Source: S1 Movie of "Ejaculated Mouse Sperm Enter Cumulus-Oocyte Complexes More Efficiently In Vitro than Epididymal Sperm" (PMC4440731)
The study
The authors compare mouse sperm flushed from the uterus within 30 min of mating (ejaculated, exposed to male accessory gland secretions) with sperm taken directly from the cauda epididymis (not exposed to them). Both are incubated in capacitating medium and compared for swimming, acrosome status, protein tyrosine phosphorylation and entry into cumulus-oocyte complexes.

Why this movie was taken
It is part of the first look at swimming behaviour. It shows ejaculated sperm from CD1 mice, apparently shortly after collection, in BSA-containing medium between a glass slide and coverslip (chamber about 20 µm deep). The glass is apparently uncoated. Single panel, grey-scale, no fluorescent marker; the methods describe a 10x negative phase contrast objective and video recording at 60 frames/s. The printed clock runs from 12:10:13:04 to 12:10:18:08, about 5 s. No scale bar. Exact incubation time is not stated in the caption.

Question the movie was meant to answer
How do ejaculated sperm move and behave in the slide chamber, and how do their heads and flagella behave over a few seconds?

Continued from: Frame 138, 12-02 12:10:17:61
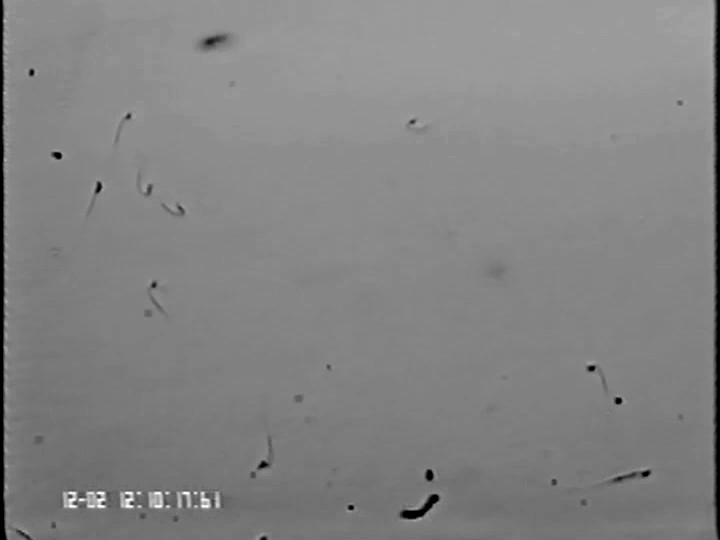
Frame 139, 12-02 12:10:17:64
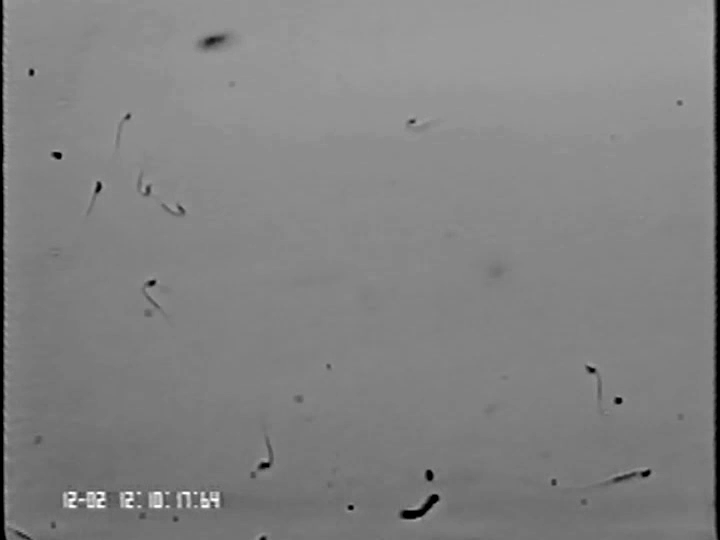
The sperm below the close pair deepens the reverse bend it had just started: in 0.03 s the curve behind its head tightens while the tail beyond keeps almost the same direction. Dynein-driven sliding is therefore probably still building curvature near the midpiece, before that bend has travelled far tailward. The head swivels within about half its length and changes from compact to elongated, so it can tilt as the bend grows and its outline does not mark one fixed beat phase. This again fits a loose anchor.

The former free swimmer does the reverse: its hook partly opens, its head turns toward the line of the tail and more of the flagellum comes into view, but it gains no ground. The faint upper sperm's tail also swings open, while the sharply angled sperm rounds its bend slightly. The pair stay hooked with little change, and the lower left-edge cell and the swimmer's old neighbour remain still, so each active cell keeps its own beat phase.

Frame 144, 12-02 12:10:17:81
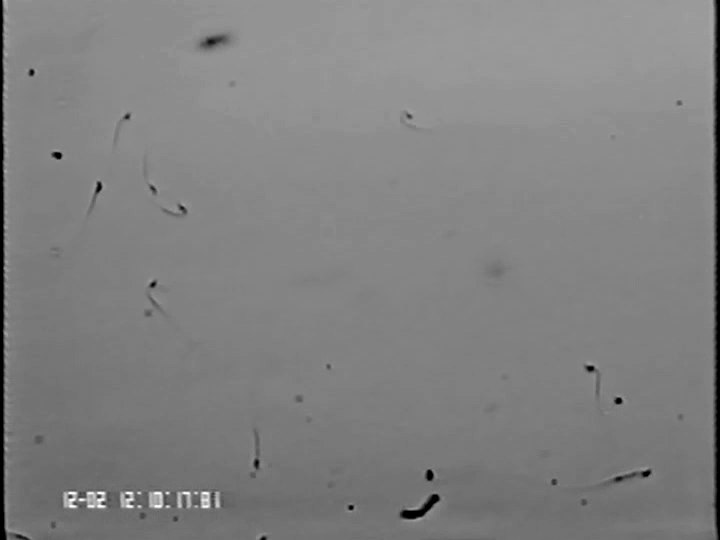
Three sperm repeat a bend to the same side at nearly the same spot behind the head, so their axonemes run fast, lopsided beats while the heads stay put. The sperm below the close pair opens its V and re-forms it toward the same side in about 0.14 s, close to its earlier rate. The curve flattens without reversing, so dynein activity does not clearly switch sides in this cycle, and its beats are not all alike.

The sharply angled sperm opens and rehooks over a similar time, then releases almost straight in only 0.03 s. Stored elastic strain probably helps that recoil. In the pair, one cell opens, rehooks and reopens, while its neighbour stays hooked.

The former free swimmer holds its hook, now stalled for over two seconds, still favouring capture. The faint upper sperm carries its hooked tail lower beneath its head, continuing its reversed turn. The lower left-edge cell and the swimmer's old neighbour remain still.

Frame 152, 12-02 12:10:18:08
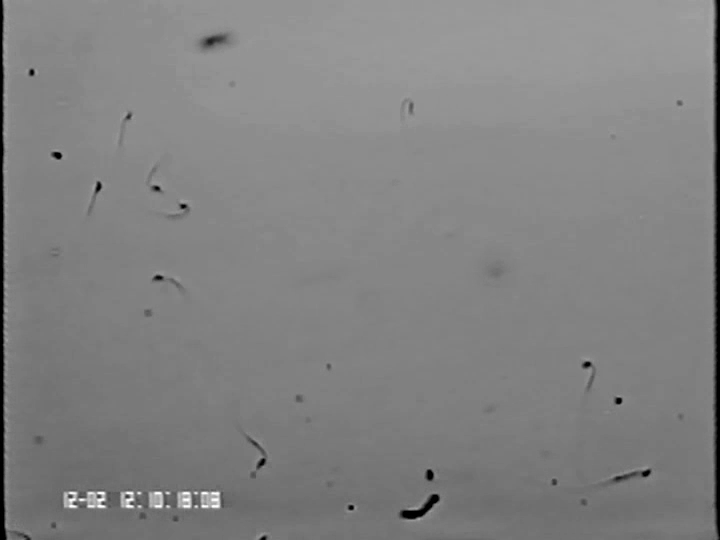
The sperm below the close pair folds to the same side twice, 0.17 s apart, again about six beats per second. Between folds it straightens with a slight opposite curve, and it ends clearly arched the other way. Its dynein activity therefore probably does switch sides, more weakly in some beats, so I leaned too far toward a one-sided beat last time. The sharply angled sperm hooks, opens and rehooks in about 0.13 s, always to its usual side.

The former free swimmer opens nearly straight and rehooks, its tail swinging round a head that stays put. After more than 2.5 s without progress, capture by the glass is the best explanation. The faint upper sperm folds into a hairpin and holds it, while one cell of the pair hooks and partly reopens. The flagellum at the far corner lies nearly along the field edge and still flexes. The lower left-edge cell and the swimmer's old neighbour remain still.

The movie thus ends with most active sperm pivoting about apparently anchored heads. Seminal proteins may promote this, but that needs the epididymal comparison.

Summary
Dynein motors slide axonemal microtubules to bend each sperm's flagellum. In this shallow glass chamber a bend produces thrust if the head is free, or rotation if it is held. Nine sperm could be followed, plus the flagellum of a tenth whose head apparently lay outside the field. From 12:10:13:04 to 18:08, five of the nine beat actively yet stayed near one place: two with heads confined to about one head length either side of a point, the faint upper cell and the close pair. One of the pair swung its head several head lengths outward until about 14:6, then held there before creeping two to three head lengths from about 16:6. The tenth cell's flagellum swept round in the same way. One left-edge sperm bent weakly, and two sperm stayed still throughout. A single cell swam freely, its head at the field edge from the start, stalling across a still neighbour from about 14:24, breaking away after 14:64 and losing headway at about 15:4. It beat in place to the end, probably captured by the glass. The two best-followed flagella made about six and seven and a half beats per second, often bending more strongly to one side; only about 19 distinct images a second are present, so faster movements could be missed. Cells kept separate beat phases, which argues against bulk flow. Capacitation state cannot be read from these images.

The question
Most active ejaculated sperm here move without travelling: they pivot about nearly fixed heads while their flagella fold behind the head, straighten and sometimes reverse. Progressive swimming was brief and limited to one cell. The movie answers the question partly. The behaviour is clear for these few cells: compare 13:04, 16:34, 17:54 and 18:08 for held heads, 13:97–15:17 for free swimming with a stall, and 15:71–18:08 for probable capture. Head attachment is inferred from position, not seen. Five seconds of one field gives no reliable proportions. In the companion epididymal movie many sperm trace long, curved paths across a similar field, which supports a real difference, but neither movie can show which accessory gland component causes the sticking. Epididymal mouse sperm can also tether to glass in other work (PMC4354980), so tethering alone does not mark ejaculation.

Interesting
1. The sharply angled sperm's tail turns about 330° in one direction about its head (13:04, 14:61, 16:34, 17:54, 18:08). The sperm below the pair turns the same way, one of the pair oppositely, and the faint upper cell makes about one full turn, then reverses from about 16:6. In other mouse sperm, the face of the hooked head that is presented sets the spinning direction, and a brief release that lets the cell roll reverses it (PMC4354980). That could apply here, although the upper cell kept hooking to the same side as it reversed. The turning is fairly sure, the cause speculative. High-magnification tracking of head face and bend side would test it.

2. The free swimmer stopped within about two and a half seconds of appearing, then stayed for over two and a half more, and the outer cell of the pair also settled after a wide swing. Attachment may be rapid on contact. Confidence is moderate, with few examples. Focal-depth tracking, gentle flow and non-stick coatings would test it, with seminal vesicle fluid added to epididymal sperm.

3. Several cells repeatedly bend to one side, sometimes holding the bend before fast release, and the captured swimmer changed its hooked side at about 17:5. Calcium-biased dynein activity could do this, but tethering or rolling could too. In tethered human sperm, uneven timing within each beat is enough to turn the cell (PMC5680276). The pattern is fairly sure, the mechanism uncertain. Calcium imaging with CatSper inhibition in free and tethered cells could separate them.

